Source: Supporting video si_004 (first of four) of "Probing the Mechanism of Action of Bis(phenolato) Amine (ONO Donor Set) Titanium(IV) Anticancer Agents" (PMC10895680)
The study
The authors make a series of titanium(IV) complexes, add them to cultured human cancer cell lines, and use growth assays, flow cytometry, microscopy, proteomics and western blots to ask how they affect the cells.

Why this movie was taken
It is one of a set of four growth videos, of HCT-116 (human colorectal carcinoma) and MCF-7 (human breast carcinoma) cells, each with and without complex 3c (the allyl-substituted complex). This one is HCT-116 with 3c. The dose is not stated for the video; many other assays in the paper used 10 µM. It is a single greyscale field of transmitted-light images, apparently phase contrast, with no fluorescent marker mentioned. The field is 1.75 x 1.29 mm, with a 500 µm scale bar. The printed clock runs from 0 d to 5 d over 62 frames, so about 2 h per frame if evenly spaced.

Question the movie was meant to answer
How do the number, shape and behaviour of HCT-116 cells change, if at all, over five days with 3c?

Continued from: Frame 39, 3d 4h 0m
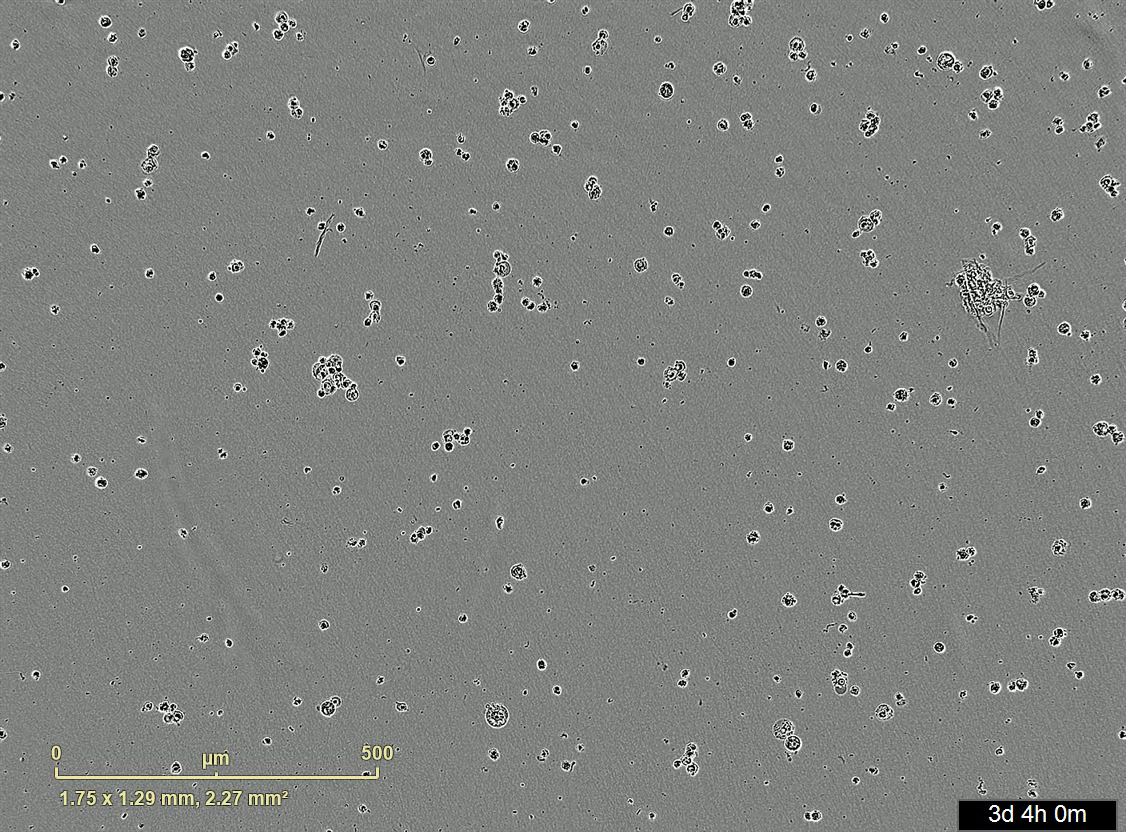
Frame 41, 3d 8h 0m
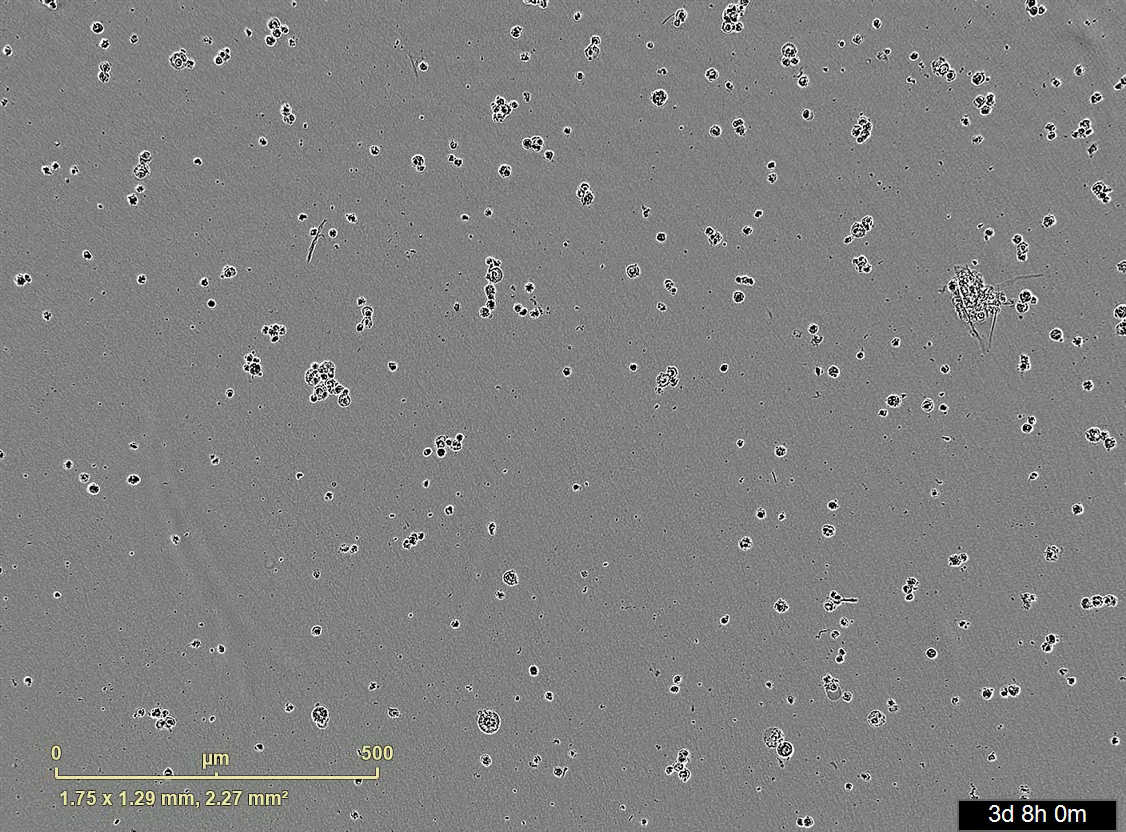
HCT-116 cells remain rounded, nearly immobile and non-dividing between 76 and 80 h, while a few of the remaining smooth cells lose their regular outline. Near the top, a smooth, dark-centred cell right of the midline keeps its form to 78 h and is coarse and knobbly by 80 h. The large, clear-rimmed cell farther right changes over the same 2 h into a lobed mass. Such abrupt change after many quiet hours fits blebbing or membrane failure once a cell's ion balance or cortex gives way, probably a late, cell-by-cell consequence of earlier stress. A compact cell near the upper left also becomes broader and lobed, so it may be swelling or blebbing. Staying in place does not prove adhesion: a dead or rounded cell can simply rest on the dish.

At lower left, a body and its small partner become one round outline after 78 h; overlap is the likeliest reading, and this is not evidence of division. Most other cells barely change, which could mean arrested survivors or dead cells still holding their shape; phase contrast cannot separate these.

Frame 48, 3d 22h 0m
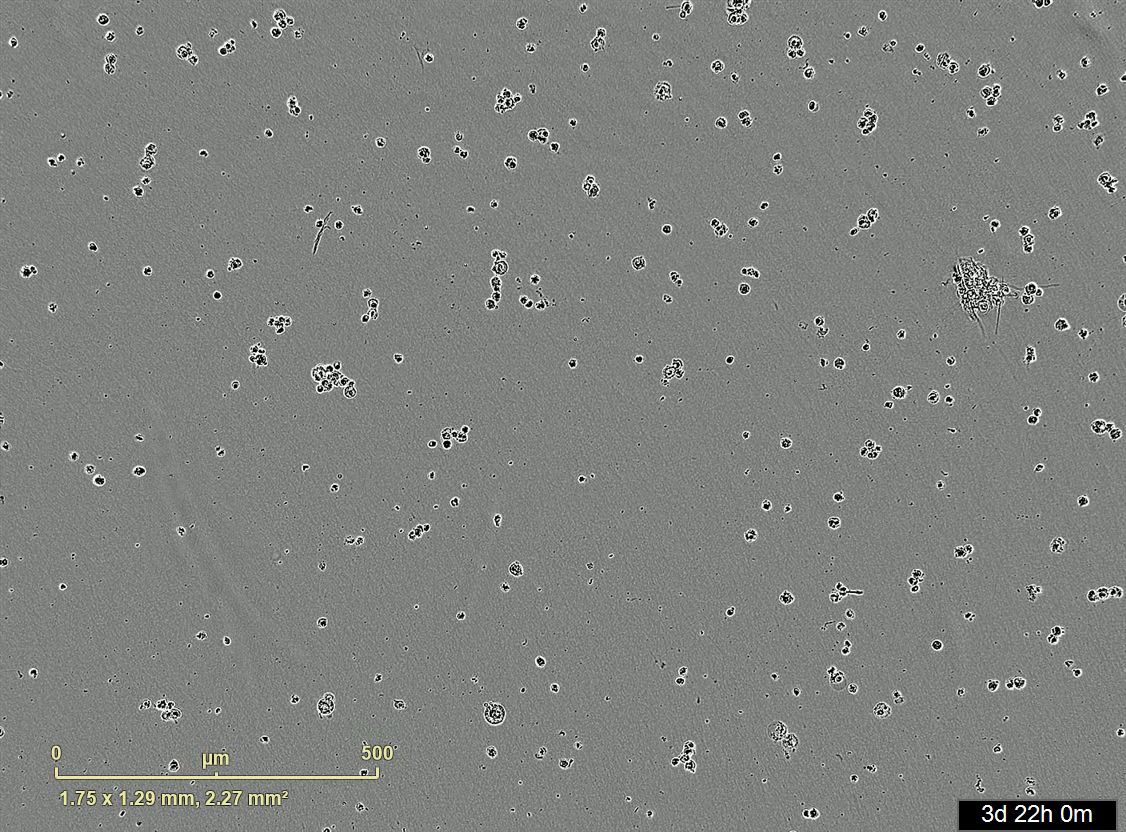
HCT-116 cells continue to deteriorate one at a time between 80 and 94 h, with no visible division, respreading or regrowth, so the population looks non-recovering rather than merely paused. The cell near the top, just right of the midline, that had only begun to look knobbly opens into a coarse, irregular mass by 84 h and stays that way, as expected when late blebbing ends in membrane failure. The darker member of the large pair near the bottom right becomes pale and granular by about the same time and does not recover, probably because leaking contents reduce its phase contrast.

Adhesion also fails late. A compact group of about four cells right of centre holds its place until 90 h, then moves roughly 300 µm by 94 h without spreading, which fits detachment and passive drift. Its cells still stick to one another, through cadherins or simply dead-cell stickiness. Other immobile cells may likewise only be resting weakly on the dish.

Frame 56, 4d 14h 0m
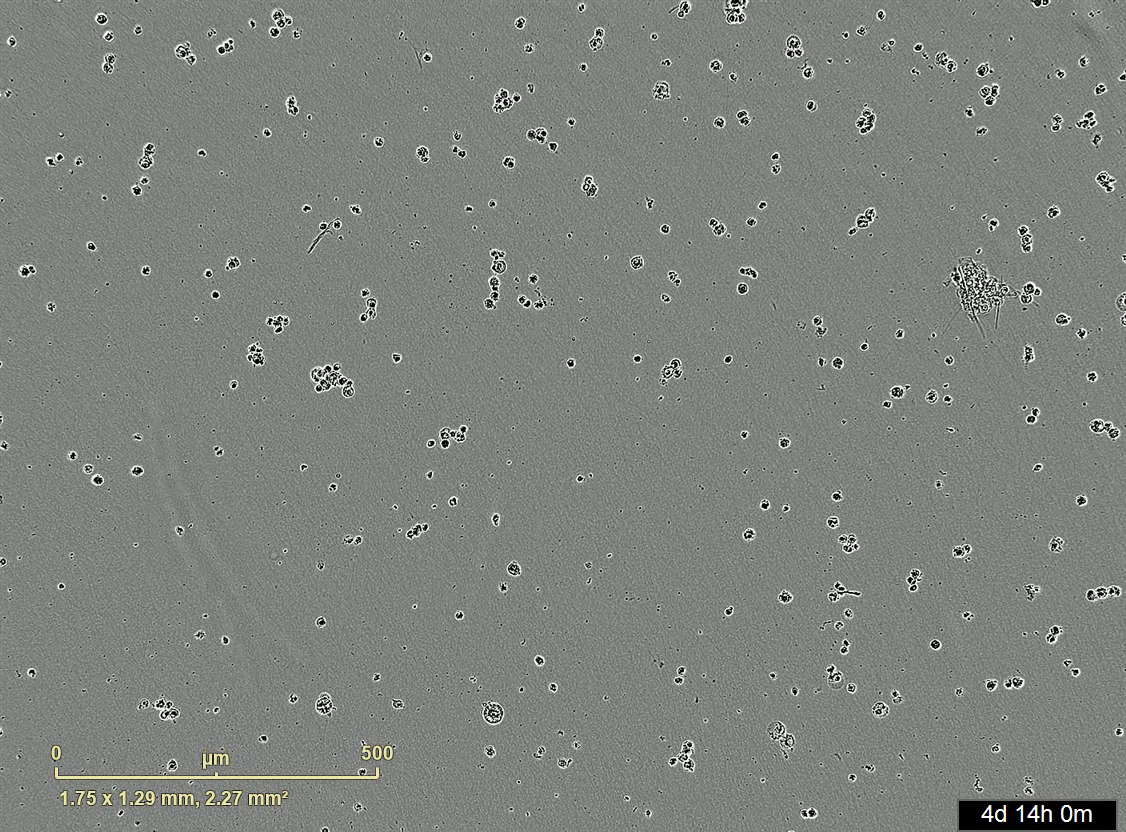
The HCT-116 population is now almost static. Between 94 and 110 h no cell clearly divides, respreads or crawls, and the islands gain no members. Sixteen hours is less than one cycle for cells that divide about once a day, so the lack of division here means little by itself; the lack of motion means more, because even arrested but living cells usually shift and ruffle their edges. Near-total stillness over 16 h therefore makes death or deep inactivity likelier than a reversible pause, although without a viability marker the smooth, round cells remain uncertain. The damaged cells, including the pale pair near the bottom right, persist as granular bodies, probably because a culture like this has no phagocytes to clear its dead.

The group of about four cells that detached earlier travels again, roughly 150 µm within the first 2 h, then stays put without flattening. Its members remain together, and the stop-and-go movement supports passive drift over restored integrin grip. Growth failure with 3c is thus sustained here, but how much is due to 3c still needs the untreated movie.

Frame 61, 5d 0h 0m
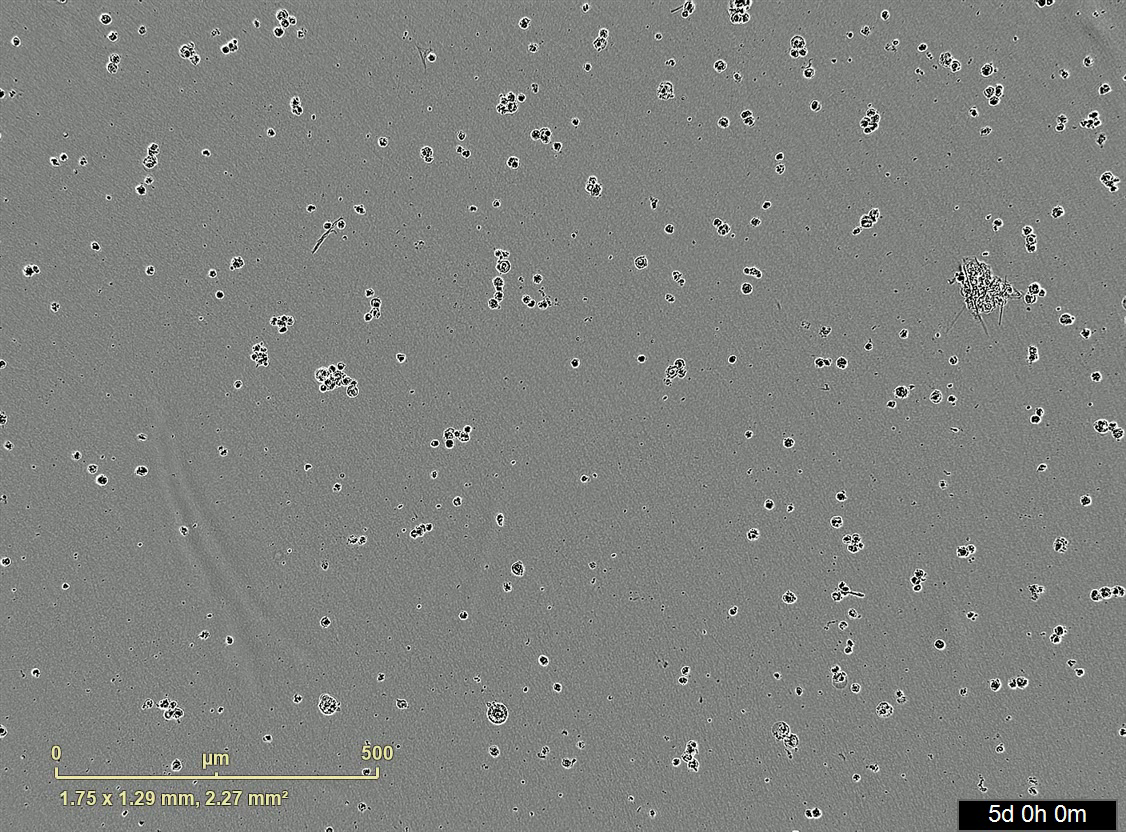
The HCT-116 population ends the five days without recovering. Between 110 and 120 h no cell clearly divides, respreads or crawls, and nearly all the rounded bodies keep their positions relative to one another, apart from a small shift of the whole field. Another 10 h of stillness strengthens the case for death or deep inactivity, though intact-looking round cells could still be alive.

A little decay continues. Right of centre, a small group of round bodies loses its compact outlines and leaves faint, irregular remnants, while an extra round body appears beside the pair about 60 µm below. Breakup of weakly held, probably dead cells with one member drifting off would explain both; division is less likely.

Over the whole movie, these cells first attached, moved and partly divided, then rounded during days 1–2 and degenerated one by one. This fits delayed toxicity with adhesion loss, possibly including mitotic failure; the untreated movie must show how much is due to 3c.

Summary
HCT-116 cells grow by gripping the dish through integrins, spreading with actin, rounding to divide, then flattening into cadherin-joined islands. Here the sparse cells began that programme: between 0 and 20 h many attached, spread, migrated and formed contacts, and about a dozen rounded and became pairs, with the first daughters flattening by 12 h. From about 26 h spread cells contracted, and by 42 h most were round, with only a few angular holdouts. Mitotic entry alone cannot explain this, because many stayed round for hours without dividing. Failing adhesion or mitotic arrest fits better. Some daughter pairs became single round bodies, one by 24 h and several more at 30–38 h.

From about 30 h cells also became swollen, granular or lobed, one by one. A few cells stayed angular or re-lengthened near 48 h, and another changed shape until about 66 h, so decline was uneven. Detached pairs and groups then drifted. After 94 h almost nothing moved except by passive drift and slow breakup, and no colonies had formed by 5 d.

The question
With 3c present, HCT-116 cells show no sustained increase in number over five days; they lose spread shape, motility and visible division. Cells and bodies cover about 8% of the field at first and 5% at the end. The share of outlines that are clearly non-round peaks near 40% at 18 h, falls to about 25% by 42 h and is about 19% at 5 d. In the companion movie of growing cells from the same set, cover rises from about 6% to 86%, doubling roughly daily, and cells form joined sheets. Early behaviour is broadly similar in both: cells attach and spread, and those with 3c also divide. The difference opens during the second day. This makes handling or ordinary culture conditions poor explanations and points to 3c. The comparison has a limit: the two growing-cell files of the set are identical, so their cell line is uncertain and their being untreated is inferred from growth. Dose and time of drug addition are also unknown. Stillness suggests widespread death but cannot prove it without a viability marker, and persistent dead bodies make counts of living cells unreliable.

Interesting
1. Daughter pairs that formed from single rounded cells at 16–20 h become one body at about 32 h. In the two cleanest cases the outline keeps about three quarters of its area, as expected if two volumes join. Cleavage furrow regression, giving binucleate cells, fits best; confidence is moderate, since re-fusion or overlap looks similar. Integrin adhesion normally supports the final cut, though active Ras can bypass it (PMC6702736), and extra centrosomes after failed cytokinesis can activate p53 (PMC5287111). Labelled histones and membranes with faster imaging, plus DNA content, would test it.

2. Most cells round before they visibly break down. Adhesion loss may be an early response, leading to detachment-induced death (anoikis), or cells may be dying in mitosis. A different titanium(IV) complex, the salan Tc52, appeared to act on the cytoskeleton and blocked HeLa cells in G2 (PMC4944496); whether 3c does so is a guess. The order is fairly secure, the cause is not. Phospho-FAK, paxillin, tubulin and phospho-histone H3 staining at 20–42 h, with and without ROCK or caspase inhibitors, would help.

3. A broadly spread cell near the bottom, star-shaped by 22–30 h, can be followed as it becomes the unusually large round cell seen at 42 h, about 35–40 µm across including its halo; at 5 d it is slightly smaller, with a clear rim around dense contents. Swelling or polyploidy could explain it; confidence is low. DNA staining, propidium iodide and caspase-3/7 or LDH-release assays would separate polyploidy, apoptosis and necrotic swelling.

